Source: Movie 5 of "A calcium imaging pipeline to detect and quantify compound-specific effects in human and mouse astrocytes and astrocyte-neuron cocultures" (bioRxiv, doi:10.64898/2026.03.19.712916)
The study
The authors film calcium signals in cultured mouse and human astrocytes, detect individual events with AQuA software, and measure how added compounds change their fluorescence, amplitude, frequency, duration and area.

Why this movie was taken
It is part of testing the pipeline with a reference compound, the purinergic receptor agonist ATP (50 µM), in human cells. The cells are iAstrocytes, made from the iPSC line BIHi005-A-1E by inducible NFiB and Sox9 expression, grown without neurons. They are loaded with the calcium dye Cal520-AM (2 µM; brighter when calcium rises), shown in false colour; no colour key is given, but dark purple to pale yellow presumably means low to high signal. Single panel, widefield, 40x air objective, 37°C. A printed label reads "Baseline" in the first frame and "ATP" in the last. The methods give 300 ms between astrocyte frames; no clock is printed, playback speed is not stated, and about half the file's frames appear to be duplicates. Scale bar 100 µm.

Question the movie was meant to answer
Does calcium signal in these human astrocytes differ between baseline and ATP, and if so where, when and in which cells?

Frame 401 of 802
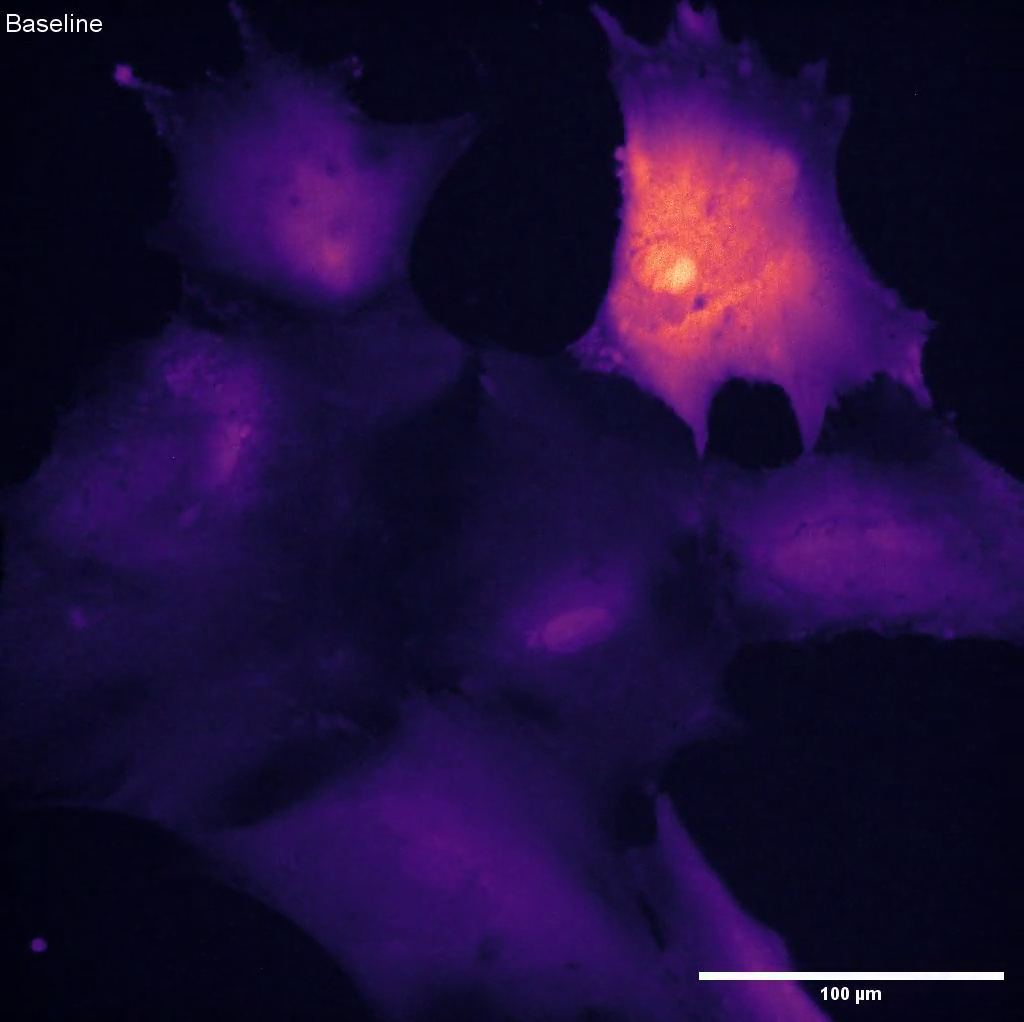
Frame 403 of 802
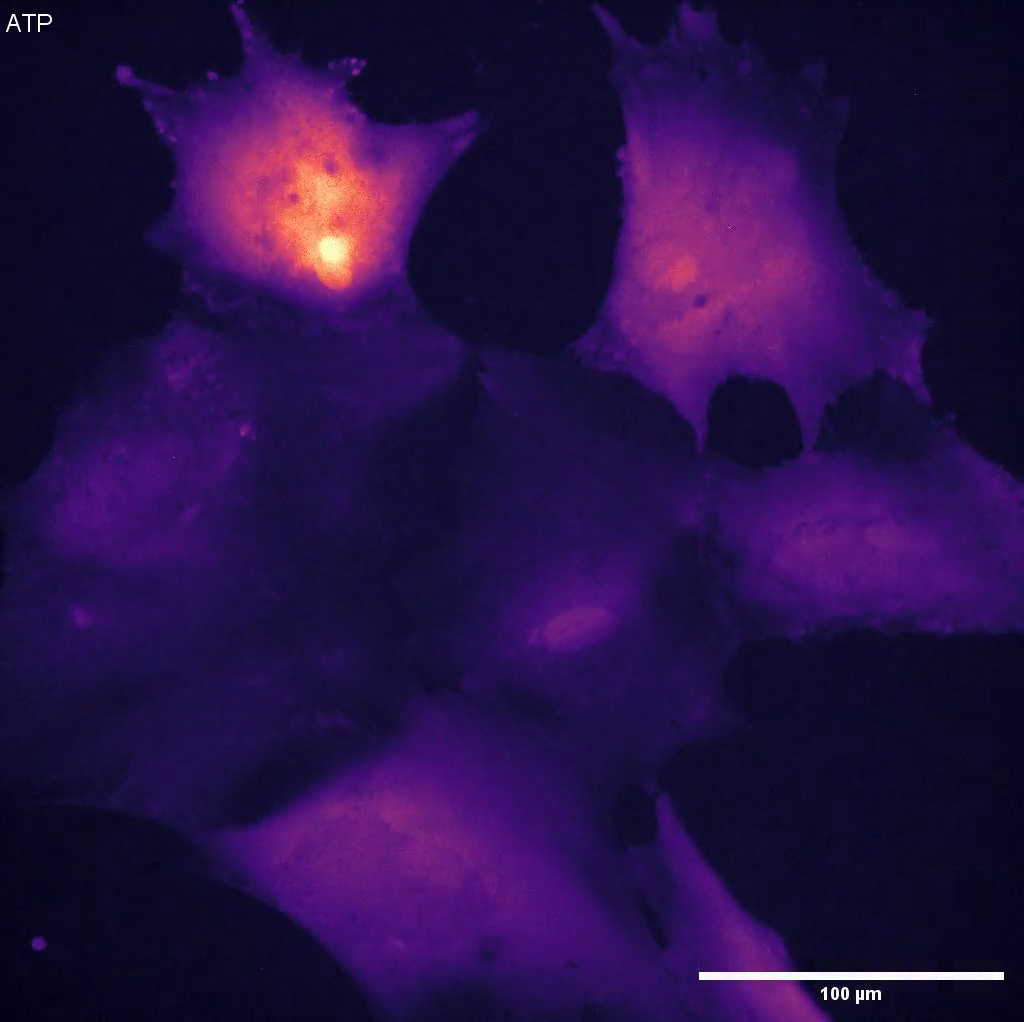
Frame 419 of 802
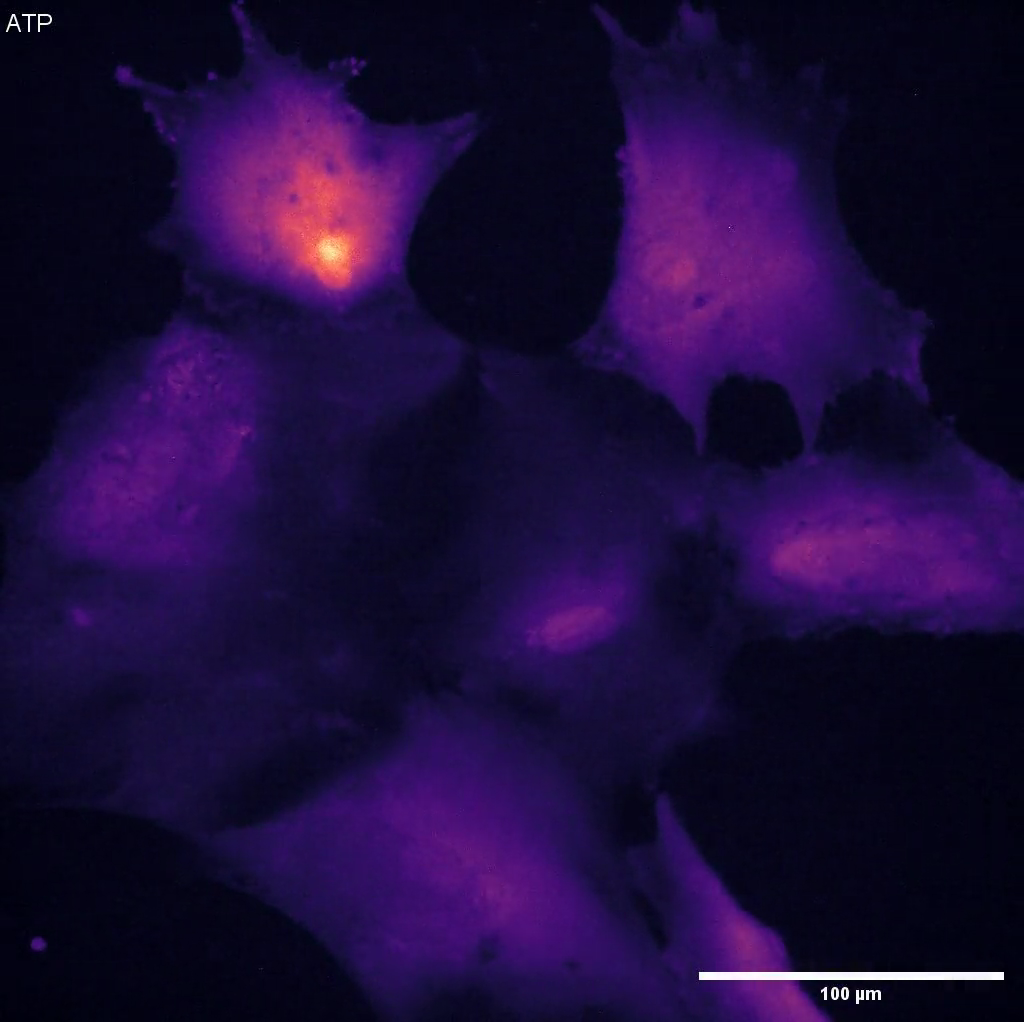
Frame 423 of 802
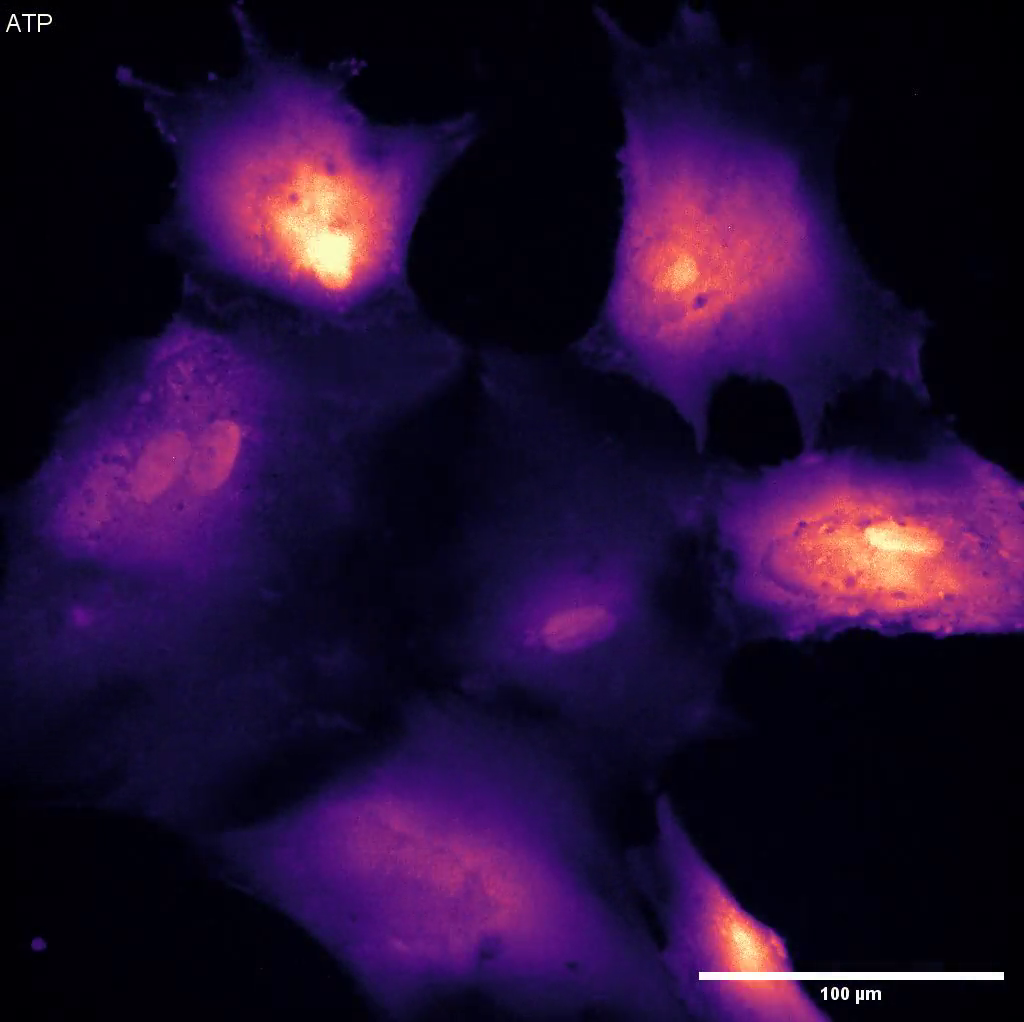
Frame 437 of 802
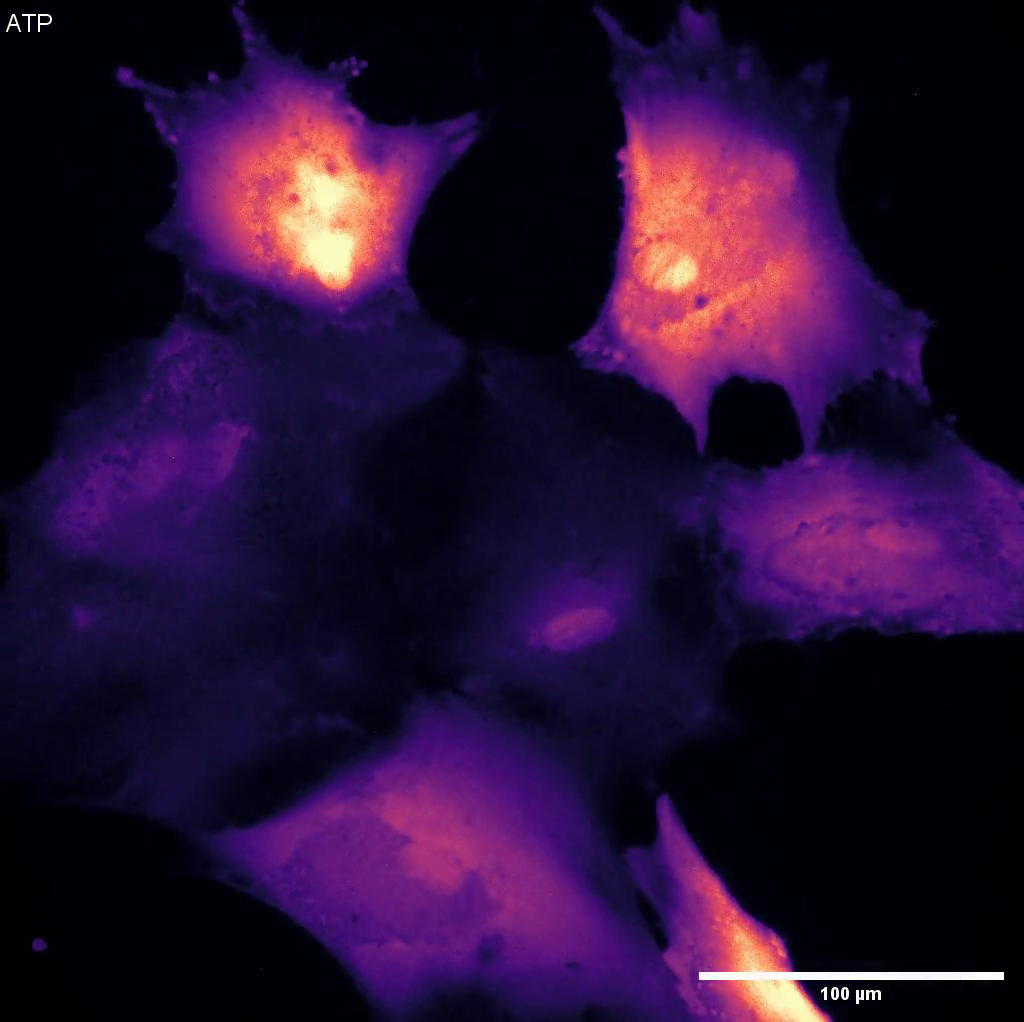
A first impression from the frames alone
The shared rise after the ATP label seems to start at the same subcellular sites as spontaneous events. Seen: at frame 419 the right-hand cell is already brighter at the left of its body (with some signal along the lower arm). The left side also led its spontaneous rises at frames 92 and 298. At 423 the whole body and the oval are high. The upper left cell re-rises most strongly at the lower end where its spontaneous transient began (229-252). A bath agonist acting on receptors all over the surface might be expected to raise calcium evenly. Inference: fixed IP3-receptor clusters or receptor-rich domains set the starting point whatever the trigger. Alternatively, the right-hand cell's rise at 419 was a spontaneous event that happened to come just before the shared one. This refines the note that body and arm rose together.

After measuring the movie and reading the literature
ATP rise starts at usual sites, two cells
In two of five testable human astrocytes the calcium rise after ATP began in the same part of the cell as earlier spontaneous rises, while a third agreed only as its shape predicts, a fourth matched one of three events, and a fifth did not match.

Does ATP make calcium rise evenly in these human astrocytes, or from the places where each cell already fires on its own? In two of five testable cells it starts at the usual place. As a rule for all five, it is not established: when start sites are compared with points of similar brightness and distance from the edge, the pooled match is not better than chance would allow (p 0.06-0.31). Repeat additions, vehicle controls and receptor tests cannot be done from this movie.

The right-hand cell is clearest. Between frames 417 and 419 it gains 24 units at its left, 14 at its right and 2 between, without background correction. The gap is the nucleus by eye. Six of eight baseline events start within 8 um of the ATP site; two do not, and two of three later events start at the other end. Excluding the nucleus leaves six matches, or five at the lowest threshold. In the upper left cell the lower end rises first and the upper end follows, as in its single baseline event. The reader's 'most strongly' should read 'earliest'.

The other three weaken the claim. The upper right start is no better than its central position predicts. The bottom cell matches one of three events, and the left cell none of five.

A chance spontaneous event at 419 is unlikely: the left cell body and upper left cell rise in that same frame and the others soon after. Background light falls then too, consistent with fluid addition (inference). Movement is negligible. Fronts share no direction across cells, although the upper left front is nearly planar.

What is seen is a focal start, shared with spontaneous rises in two cells. Why is untested. Regions with more excitable release are a reasonable account; IP3-receptor clusters are one candidate, geometry a serious rival. An even rise is not the expected result of a bath agonist anyway: in HEK cells carbachol and uncaged IP3 use the same immobile sites (PMC5702060), and tethered receptor clusters are needed for global signals in HeLa cells. What remains new is an example in two astrocytes.

The source paper does not report start sites in the text searched or in Figs 1, 2, 7 and 8. Three other ATP movies give no support: two rise too fast, and in ioAstrocytes one of six regions correlated clearly and four were negative.

The left cell offers a lead: its habitual strip had just fired, and another region led after ATP. That is one event.

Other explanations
1) Geometry and nuclear lag: perinuclear cytoplasm leads in any rise. About 0.35 as the main cause over the five cells. For: pooled matched test p 0.06-0.31; upper right explained; onset there follows edge distance (-0.67) and brightness (-0.65). Against: asymmetric starts in right and upper left; nucleus exclusion leaves the right-cell match.
2) The right cell's rise at 419 was a chance spontaneous event: about 0.1. Against: left cell body (+14) and upper left lower end (+15) rise in the same frame, with the background drop, and other cells follow at about 421-423. For: the cell cycles spontaneously.
3) ATP arriving from one side: about 0.1 in general; in the upper left cell, whose front is close to planar (R2 0.8), it cannot be excluded by the ATP event alone, though its spontaneous events run the same way.
4) Background, display or movement artefact: below 0.05 for the right cell (raw rise without correction); clipping limits the upper left and upper right maps.
5) Receptor-rich domains or autocrine ATP rather than release sites: not distinguishable.

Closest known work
Nearest opened: PMC5702060. In HEK293 cells loaded with Cal520, carbachol and caged IP3 evoke puffs at the same immobile sites, with no evidence that receptors deliver IP3 to special sites; its introduction calls recurrence at a small number of sites that often initiate global signals a common theme in several cell types. Same: two triggers, shared sites. Differs: agonist against uncaging, not agonist against unprovoked rises; TIRF puffs, not whole-cell rises. Left as new: an example in 2 of 5 human iPSC astrocytes.
PMC8302619 (opened): KRAP-tethered immobile IP3-receptor clusters are needed for puffs and global histamine signals in HeLa cells; a mechanism, not astrocytes.
PMC7253181 (opened): puff flurries accompany the rise for agonist and uncaged IP3 in HEK cells.
PMC5640625 (abstract only): waves between astrocytes, not start sites within one.
Older work on wave-start loci in single cultured astrocytes is a remembered lead; the title search did not retrieve it.

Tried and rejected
First right-cell boxes were too low and showed a falsely even rise; replaced by increment maps and a profile. The pooled p of 0.01 is no longer offered as evidence: with matching it is 0.06-0.31. Correlations alone rejected as proof: spontaneous-spontaneous rho runs from -0.8 to 0.96, and the right cell's ATP-baseline rho from 0.03 to 0.74. Partial correlations were negative for the left cell and for two of three bottom-cell events. Left-cell rank moves between about 0.2 and 0.8 with mask, start frame and threshold, while its start site never matches. Replication in Movies 2, 3 and 6 uninformative. Kept-frame interval (300 or 600 ms) not settled, so speeds are in kept frames.

